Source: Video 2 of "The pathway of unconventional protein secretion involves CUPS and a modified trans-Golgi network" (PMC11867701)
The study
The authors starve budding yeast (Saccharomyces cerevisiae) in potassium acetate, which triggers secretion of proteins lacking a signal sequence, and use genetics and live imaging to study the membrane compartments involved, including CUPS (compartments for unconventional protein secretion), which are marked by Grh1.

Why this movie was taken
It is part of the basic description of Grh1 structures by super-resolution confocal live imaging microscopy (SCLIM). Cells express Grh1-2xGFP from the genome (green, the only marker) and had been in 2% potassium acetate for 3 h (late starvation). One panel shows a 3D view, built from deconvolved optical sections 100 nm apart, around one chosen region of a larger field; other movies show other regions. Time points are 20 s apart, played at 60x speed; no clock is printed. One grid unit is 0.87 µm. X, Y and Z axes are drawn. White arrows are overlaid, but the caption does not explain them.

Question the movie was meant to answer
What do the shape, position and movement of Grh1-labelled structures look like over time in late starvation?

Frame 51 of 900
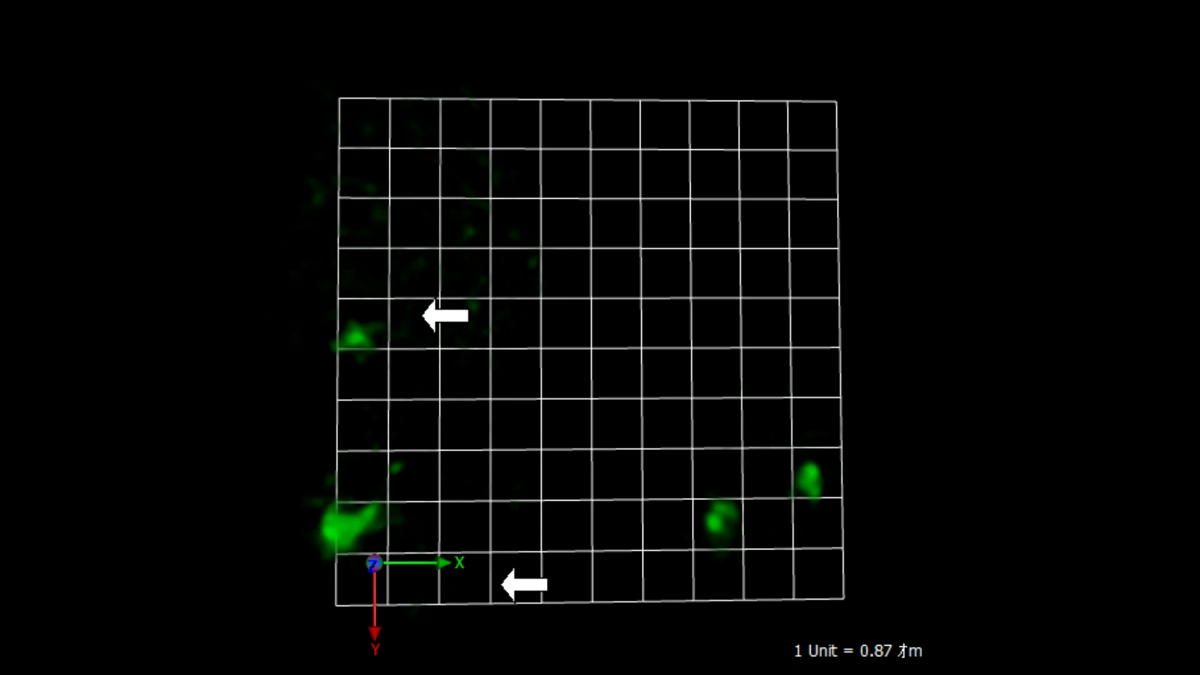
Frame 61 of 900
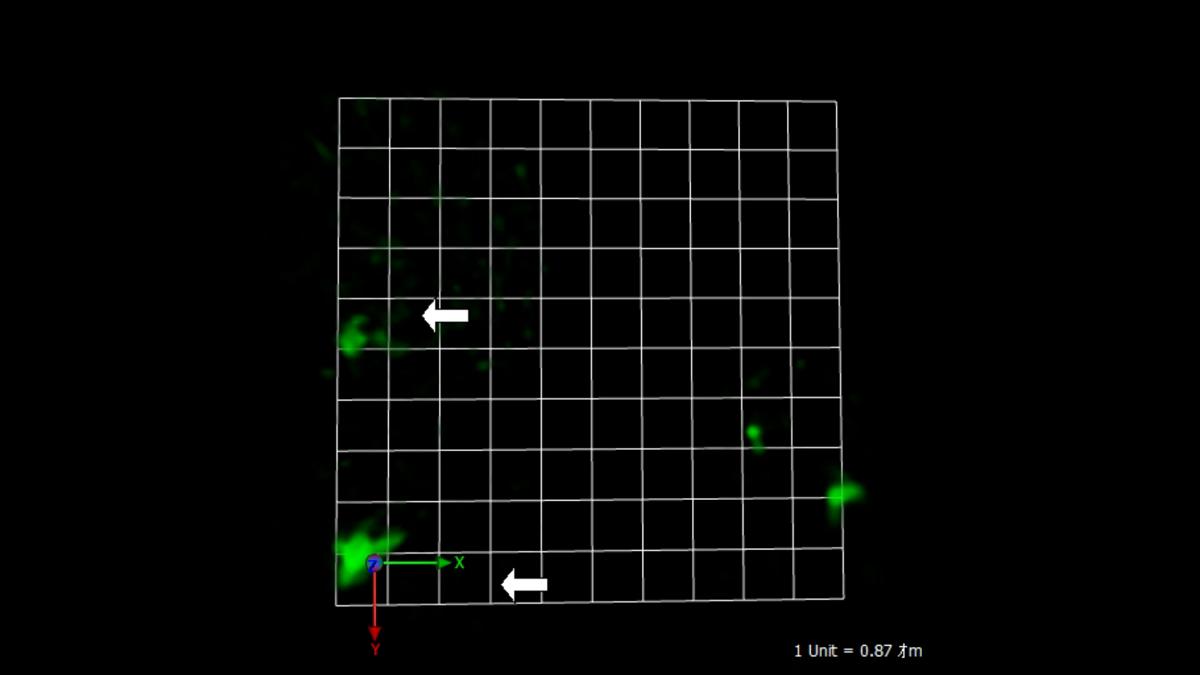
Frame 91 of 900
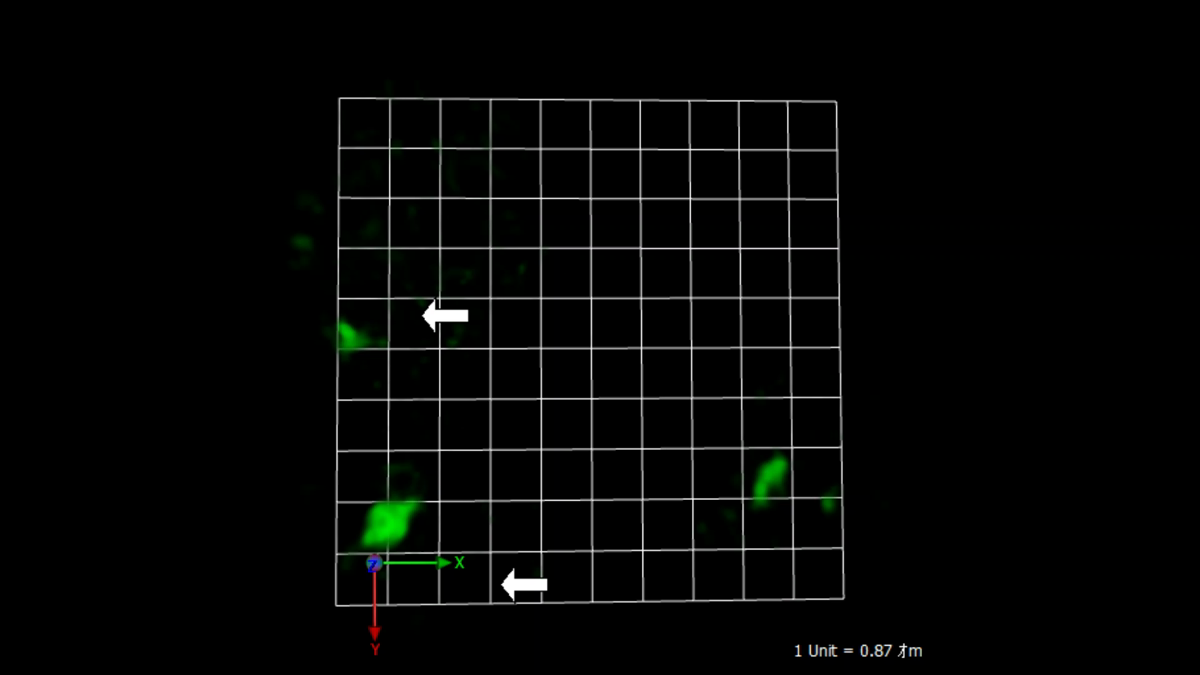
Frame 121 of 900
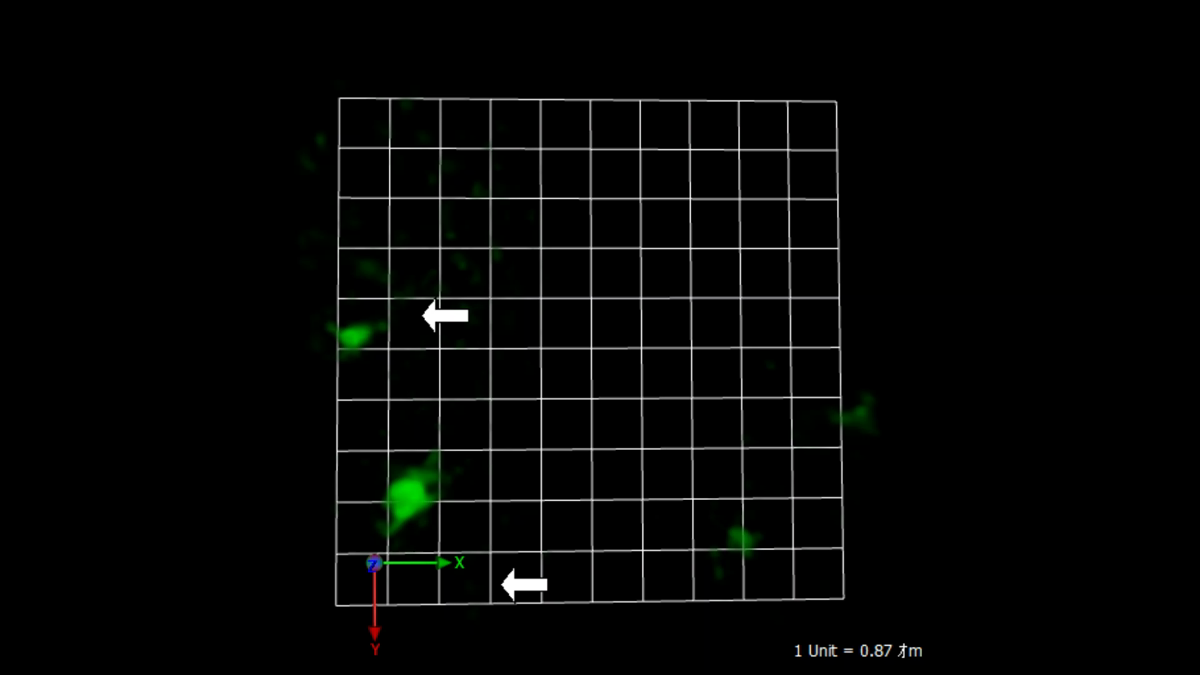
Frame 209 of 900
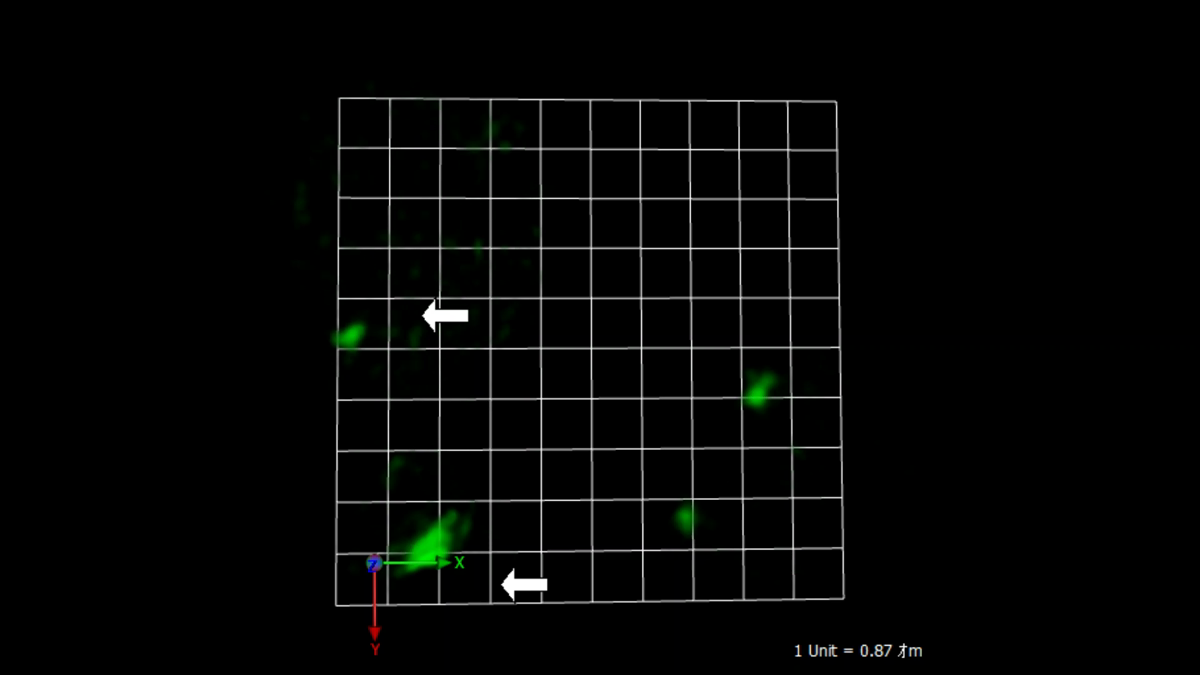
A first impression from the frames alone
Right-hand bodies explore a cell-sized region much faster than expected for large membranes in starved cytoplasm. Seen: the right-hand bodies appear almost anywhere within roughly 4 by 4 µm, including its middle, often over 1 µm from the previous time point, while the left-hand bodies are usually slow. Established: in other work, starved or energy-depleted yeast cytoplasm often becomes less permissive to motion of large particles, although this depends on the starvation condition. Guess: these Grh1 bodies may sit in a more fluid place, for example inside the vacuole after engulfment, where particles can move freely. Their decline in signal would not conflict with that. A loosely held, tumbling cell, or a cell with different physiology, is an equally serious explanation.

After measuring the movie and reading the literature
In some starved yeast, Grh1 bodies roam freely
In 3 of 6 late-starved cells from one sample, Grh1-labelled bodies move about a micrometre every 20 seconds and range widely through the cell, while the other 3 cells hold theirs much stiller; whether the roaming bodies are in the cytoplasm or the vacuole cannot be settled without a marker.

The test that matters most, a vacuole and cell-wall marker imaged with the bodies, does not exist in this movie. The compartment and the cause are therefore untested.

What is seen is solid. When yeast starve, Grh1 gathers into a few larger bodies that the authors describe as less mobile overall. In the right-hand cell, the brightest body moves a median of 1.16 um per 20 s, or 0.96 um on a conservative nearest-neighbour measure. Bodies in the two left-hand cells, in the same frames, move 0.17 and 0.08 um. The wide, 4 um territory belongs to the first 40 time points; later it shrinks to about 3 um and its centre shifts.

Across the late-starvation movies, all one sample, 3 of 7 cells have roaming bodies: this cell and both cells of Video 3. Three are slow and one, the authors' 'moving' Region 1, is intermediate at 0.31 um. In Video 3 left, identities are uncertain and the lower bound is 0.53 um. Two clean classes are therefore not shown.

Is it the vacuole? In Video 3, bodies range over 4.4-5.0 um in every time window, close to the 4.8 and 5.4 um cytosolic haze, and about half or fewer than half in most windows fit a 3.5 um circle. That speaks against a lumen there. In the Video 2 cell itself, 79-100% fit 3.5 um, and its outline in Fig. 5D may be 4 to 5 um depending on scale, so a starvation-swollen vacuole remains possible. Edge contact in Video 3 is mostly no more than chance and depends on threshold. The fitted D of 0.03-0.05 um2/s is slow for a watery lumen, but one epoch is near full mixing. Fading is not specific.

A tumbling cell is less likely: positions fill a ball better than a shell in all three roaming cells, and two-body distances vary too widely for a rigid pair. Rotation about one axis and late movement of the cell are not excluded.

The premise that such speed is surprising is weak. Grh1 and Golgi compartments roam the cytoplasm in growing yeast, and acute glucose starvation can raise the diffusivity of inert particles.

The paper already names moving and nonmoving structures. What is left as new is a measured, several-fold difference between cells of one sample. I favour ordinary roaming in the cytoplasm at about 0.55.

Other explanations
(1) Vacuole lumen, about 0.25 for the Video 2 cell, lower for the Video 3 cells. For: territory mostly fits 3.5 um; starved vacuoles reach 0.40 of cell volume, about 3.0 um in a 4.1 um cell, but matching Fig. 5D to the movie needed a scale up to about 1.2 times larger by eye, which would make the cell near 5 um and the vacuole near 3.6 um. Against: 19-34% of whole bodies fall outside the best 3.0 um circle in time points 0-39 (66-70% fit), and Video 3 territories are nearly cell-wide. Fading is not specific, since a nearly still body fades too. (2) Tumbling or rolling cell, about 0.15. For: no wall marker; territory centre moves and the last points leave it. Against: concanavalin A attachment; 71% of two-body distances lie below half the maximum versus 13% for a rigid randomly oriented pair; positions fit a ball better than a shell in 3 of 3 roaming cells (KS D 0.13 v 0.39, 0.14 v 0.36, 0.17 v 0.31). Single-axis rotation and uncertain identities remain. (3) Tracking, fragmentation or drift alone, about 0.05: lower-bound steps and slow neighbours speak against it. (4) Dying or otherwise abnormal cells, overlapping with any of these; viability untested.

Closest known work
Nearest opened: PMC11867701 (source, passages read), same sample, moving versus nonmoving Grh1 structures; left as new is only the measured size of the difference between cells and that Video 2's unmentioned right-hand cell is among the fastest. PMC10950332 (passages read): mobile ~0.5 um early-Golgi puncta, including Grh1-2xEGFP, by SCLIM, and cisternae that move around in the cytoplasm; growth phase, not starvation. PMC9996311 (passages read): 50-150 nm muNS particles diffuse 1.7-fold faster on acute glucose starvation while mRNP granules slow twofold; differs in particle, size and medium. PMC4811765 (passages read): glucose starvation restricts chromatin and mRNP motion and swells vacuoles. PMC4868542 (passages read): late CUPS as a stable secretory form; stability there concerns composition, not motion. PMC10312499: abstract only.

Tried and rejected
Splices or repeats: rejected. Field-wide drift: rejected. Identity swaps as sole cause: rejected for Video 2 right, less firmly for Video 3 left. Rolling cell with a fixed cortical body: disfavoured. My own earlier argument that the Video 2 territory is too wide for a vacuole: weakened by the windowed test and by the outline scale mismatch, and withdrawn as decisive. Edge contact in Video 3 as evidence: threshold-dependent and mostly not above chance. Signal decline as vacuolar degradation: non-specific. Haze outline of Video 2 right: too faint (peak 0.24 v 1.6-2.9).

